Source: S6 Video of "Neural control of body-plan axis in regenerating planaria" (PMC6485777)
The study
The authors combine a computational model of head-tail patterning in the flatworm Dugesia japonica with cutting, drug and RNAi experiments, and ask what sets the polarity of the body axis. They also compare normal one-headed worms with two-headed worms, which have a head at each end. Two-headed worms were made by keeping cut fragments in octanol for 3 days and letting them regenerate.

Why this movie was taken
It is a cilia flow assay on a living two-headed worm; a companion movie shows a one-headed worm. The worm is placed ventral side up, attached to the water surface, and a little carmine powder is sprinkled on its ventral side. Cilia carry the powder, so particle movement reports the direction of ciliary beat, used as a readout of cell polarity. The worm can also move by muscle. Single greyscale view, no fluorescent marker. About 10 s of real time, 80 ms per frame according to the caption, played back faster. No scale bar is seen in the frames checked.

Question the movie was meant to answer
In which direction do particles move over each part of a two-headed worm's surface?

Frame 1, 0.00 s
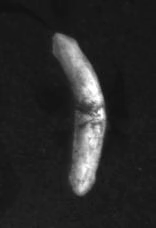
This planarian has a head at each end, joined through a shared trunk: both ends taper from slight shoulders into a snout, with no tail between them. In planarians generally, the ventral epidermis is densely covered with multiciliated cells whose cilia beat in mucus. Basal bodies in each cell are aligned so that the power stroke points tailward, which glides a one-headed worm head-first. Here the animal hangs belly-up from the water surface, so carmine caught in the ciliary flow should travel in the direction of the stroke and report each region's polarity.

The test is whether the cells have re-oriented to the new head. If each half follows its nearest head, flows should run inward from both ends and converge; if the old axis persists, some or all of the trunk should still drive particles one way, perhaps toward a head. Body-wall muscle can also move the worm, so particle motion must be judged relative to the body.

At this moment the worm is gently curved. Dark material, probably carmine, forms irregular bands across mid-body, with scattered specks near the lower head. A mid-body pile-up would fit converging flow, but uneven sprinkling or a body fold could look similar, and one frame cannot show direction.

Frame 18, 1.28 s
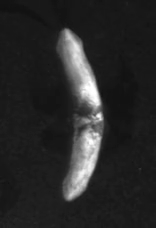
Cilia are already carrying carmine inward from both heads while muscle stretches the worm. On each half of the trunk, small dark grains slide toward mid-body at roughly 10–15% of body length per second, slowing to about 7% beside the dark bands. The grains pass over skin marks that stay put, and the whole worm lengthens by only about 4% here, so stretching cannot account for them. Opposite strokes in the two halves are the simplest cause: each half's epidermis points its beat away from its own nearer head.

Both heads also push outward at once while the shared trunk stays almost in place, and the lower trunk narrows slightly. In planarians generally, circular fibres squeezing a fluid-rich body lengthen it, and that is probably happening here. The lower head swings toward the inside of the bend and the upper one turns the other way, its snout becoming more pointed.

The dark bands on both sides of the pale mid-body strip grow broader and darker, as arriving carmine would make them.

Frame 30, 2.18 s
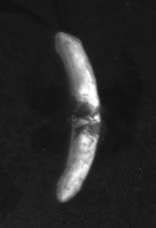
Muscle is now curling the worm instead of stretching it. Both heads swing toward the inside of the existing bend and move further than the mid-trunk, which shifts only slightly the same way, so the C-shape deepens. Longitudinal fibres shortening along the concave flank would do this. The lower head swings steadily, while the upper head reverses its earlier outward turn, mostly in the second half of the interval, and its pointed snout becomes blunt and oblique. That difference in timing is compatible with partly independent control by two brains, though the movie does not show nerve activity.

Ciliary transport continues through the change of posture. A dark clump leaves the region just behind the upper head at about 1.8 s and moves down the concave side of the upper trunk at about 17% of body length per second, while grains on the lower trunk move the opposite way, also toward mid-body. The dark mark behind the lower snout keeps its distance from the tip as grains stream away from that region, so it is probably part of the head. The lower dark band widens and darkens on both flanks, which fits carmine arriving from the lower head better than bending alone.

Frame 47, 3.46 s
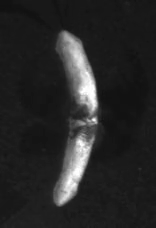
Muscle lengthens the worm again, by about 2%, while the C-bend opens slightly. The lower head reaches outward during the first half of the interval, then nearly holds its reach. Its shoulders become more distinct and its snout more pointed; the upper head's blunt snout sharpens midway. Circular fibres are probably squeezing while longitudinal fibres on the concave flank relax, so the curl noted earlier was a reversible steering movement. The mid-trunk moves bodily toward the concave side, carrying its dark bands with it.

Across this moving body, cilia keep driving carmine from both heads toward the middle. The clump on the upper trunk covers about a third of that half and slows as it nears the dark band, and grains on the lower trunk close in from the other side at about 10% of body length per second. The lower band widens most on the convex flank, from about 7% to 10% of body length.

A faint haze beside that flank spreads. It forms two lobes, one on each side of the pale strip, as mucus and carmine spilling sideways from two separate piles would do, though no grain is seen entering it.

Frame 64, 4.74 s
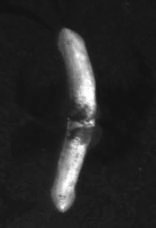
The worm keeps lengthening, by about 4%, while its bend opens further as both heads shift toward the convex side and the mid-trunk slides toward the concave side. The lower head does most of this late: its snout stays nearly in place at first, then swings outward and stretches, leaving the shoulders more symmetrical. The upper head drifts more gradually. Probably longitudinal fibres on the concave flank are relaxing while circular fibres squeeze, so the two ends again steer on different schedules.

The upper clump now reaches the edge of the dark band and slows to about 3% of body length per second, so carmine carried by cilia is packing into a pile instead of crossing to the other half. Lower-trunk grains still approach the strip from the opposite side at about 11% per second and brake in the same way. The pale strip itself stays fixed to the trunk and is not overrun.

The dark mark behind the lower snout resolves into small, closely set spots at an unchanged distance from the tip while grains move away, so it is a fixed structure, perhaps eye pigment showing through. The convex-flank haze trails the withdrawing trunk only partly, so its growing width is at least partly exposure.

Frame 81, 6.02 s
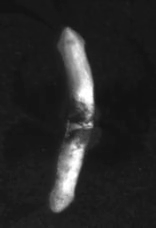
The worm has nearly stopped lengthening, yet cilia continue to sweep carmine inward from both heads, which separates surface transport from muscle. On the lower trunk, dark clumps leave the level of the eye-like spots at about 5.2 s and reach the middle of that half by 6.0 s, at about 15% of body length per second, while the spots themselves keep their place. On the upper trunk, a bright grain leaves the upper head region at about 4.4 s and runs the opposite way, joining the zone next to the dark band by about 5.8 s. Flow therefore begins close behind each head and converges on mid-body.

Muscle is steering and reshaping the heads while the C-bend persists. The upper head straightens its oblique snout into a point with more even shoulders, mostly after 5.6 s. Over the same late period the lower head loses its symmetry and swings toward the concave side, blunting its snout, probably by local longitudinal fibres shortening on that flank.

The spots behind the lower snout are two, side by side, and the upper head carries a faint mark at a similar distance from its tip. A matching position in both heads favours eye pigment showing through.

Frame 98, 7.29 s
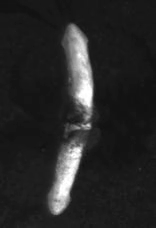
Dark clumps now travel inward on both halves at the same time, so opposed ciliary transport can be seen side by side. At about 6.1 s one clump leaves eye level on the upper trunk and another on the lower trunk; by 7.2 s each has covered about half the way to the pale strip. The upper one holds about 14% of body length per second, while the lower one slows from about 12% to 6% as it nears the dark band. A single head-to-tail polarity along the worm could not move them toward each other. The lower head's spots keep their place as the clump departs.

The two heads also take turns reaching outward, so muscle lengthens the worm by 2–3% after the near-pause. The lower head extends first: its snout sharpens until about 6.6 s, then holds its reach and becomes blunter. The upper head swings toward the convex side early, then swings partway back as it pushes outward, mostly after 6.8 s. Probably each end alternates between circular-fibre squeezing and one-sided longitudinal shortening, which fits partly independent head control.

Earlier lower clumps are packing in beside mid-body, so the denser grain there is arriving carmine.

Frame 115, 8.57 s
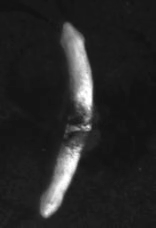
The worm curls toward its concave side while lengthening by about 3–4%, so bending and stretching muscles act together. The lower head leads: it swings steadily inward and blunts until about 8.1 s, probably as longitudinal fibres shorten on that flank, then pushes outward into a narrow snout, as circular squeezing would do. The upper head drifts more gradually the same way while mid-trunk hardly moves, so the C-bend deepens. The lower head's spots fade for a time, perhaps because the head tilts.

Ciliary convergence continues. The upper trunk's clump moves in to the bright patch beside mid-body, and a second clump that left the upper head at about 7.1 s follows it at about 16% of body length per second, slowing on approach. The mottling that appears in the bright patch after about 8.3 s is therefore carmine arriving from the upper head.

On the lower trunk, the trailing clump creeps toward the dark band at only a few per cent of body length per second. The surface nearer that head is left with few grains, so flow there is hard to read in this interval.

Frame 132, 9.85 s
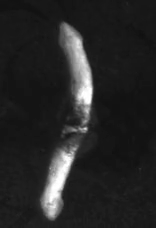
Carmine swept from both heads is now packed against mid-body. On the upper trunk, the clumps that left the head earlier reach the bright patch and brake to about 2–3% of body length per second. They join the dark grain zone, which fills across to the convex flank and advances there from about 5% to 8% of body length away from the strip, with a sharper edge by about 9.4 s. On the lower trunk, the streaky grains pack closer and their edge also advances toward that head, leaving a mostly clean surface behind. Cilia in each half are therefore beating away from their nearer head and toward the shared middle. The braking suggests that the pile, with its mucus, resists further inflow, though a weaker beat near the strip could do the same.

Muscle still steers the ends separately. The upper head bends toward the concave side until about 9.3 s, then eases partway back; the lower head swings outward mainly after 9.17 s, regaining even shoulders and straightening its half. Its spots become clear again at the same place, supporting a fixed structure.

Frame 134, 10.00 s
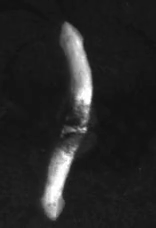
Muscle steers both heads slightly toward the convex side while mid-trunk barely moves, so the C-bend opens a little. The upper head continues easing out of its inward bend, and the lower head continues its outward swing, its snout sharpening. Longitudinal fibres on the concave flank are probably relaxing at both ends.

The spots behind the lower snout again show as two, side by side across the head, at the distance from the tip they have kept throughout. That pairing and constancy, while carmine streamed past, make eyes showing through from the dorsal side the likeliest explanation.

The carmine zones flanking mid-body keep their edges and streaky texture over this 0.15 s, and both trunk halves stay mostly clean. So short an interval adds no direction of its own, but the zones are where the grains followed earlier from each head came to rest. Ciliary polarity therefore follows the nearer head in each half, and the two flows end on either side of the pale strip.

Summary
In planarians generally, ventral multiciliated cells beat in mucus to glide the worm (PMC4799839), while layers of circular and longitudinal body-wall muscle (PMC4744845) stretch and bend it. In this two-headed worm, carmine moved from each head toward mid-body throughout. Grains and clumps left the level of the eyes at about 12–17% of body length per second, slowed over the inner part of each half, and came almost to rest at 2–4% beside a pale mid-body strip. Marks on the body, including the paired eye-like spots, stayed put as grains passed them.

The two carmine piles grew gradually. From 0.00 to 10.00 s the upper one extended from about 8% to 10% of body length from the strip along the midline, and the lower one from about 4% to 12%. Meanwhile muscle kept acting: the heads pushed outward at 0–1.28 s, curled toward the concave side by 2.18 s, and extended on different schedules until 7.29 s; the lower head curled at 8.57 s and swung back by 10.00 s. The worm ended about a fifth longer, far too slow a stretch to explain the grain movement.

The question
The movie answers the question: over both halves, particles move from the nearer head toward mid-body, and the flows end on either side of the strip, about 54% of the way from the upper snout at the start. The clearest evidence is at 6.1–7.2 s, when one clump on each half travels inward at the same time. Others include the upper clump from 1.8 s and the lower ones from 5.2 s. In the one-headed companion movie, grains run one way along nearly the whole body, at about 11% of body length per second. Ciliary polarity in the two-headed worm is therefore bipolar, each half following its own head. The movie does not show cilia or what sets this polarity. Flow on the snouts themselves, ahead of the eyes, was not resolved.

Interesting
1. The pale strip is never overrun, and stays narrow while the worm lengthens. It could be a polarity boundary with weak or disordered beating, or simply a fold or the mouth region. Confidence is low to moderate. High-speed imaging of cilia and basal-body staining across the strip would tell.

2. Grains brake near the strip, and speed in the inner part of each half falls from about 7% to 2% of body length per second over the movie as the piles widen. I am confident of the slowing. Crowded mucus probably causes it, but weaker ciliary beating there is possible. Rinsing the carmine away and repeating the assay would separate these.

3. The heads steer out of phase: the upper sharpens while the lower blunts near 6 s. Each brain may control its own half. In a differently made two-headed planarian, touching one head's margin excited only that head's brain (PMC11391828). I am confident of the movement, much less of its cause. Severing the nerve cords at mid-body should show whether the timing depends on a connection.

4. A haze spreads beside the convex flank from about 1.3 s in two lobes, one on each side of the strip. Opposed flows could be expelling mucus and carmine sideways from each pile, although the trunk's withdrawal also exposes it. Confidence is low to moderate. Fluorescent beads around one- and two-headed worms would show whether lateral outflow exists.

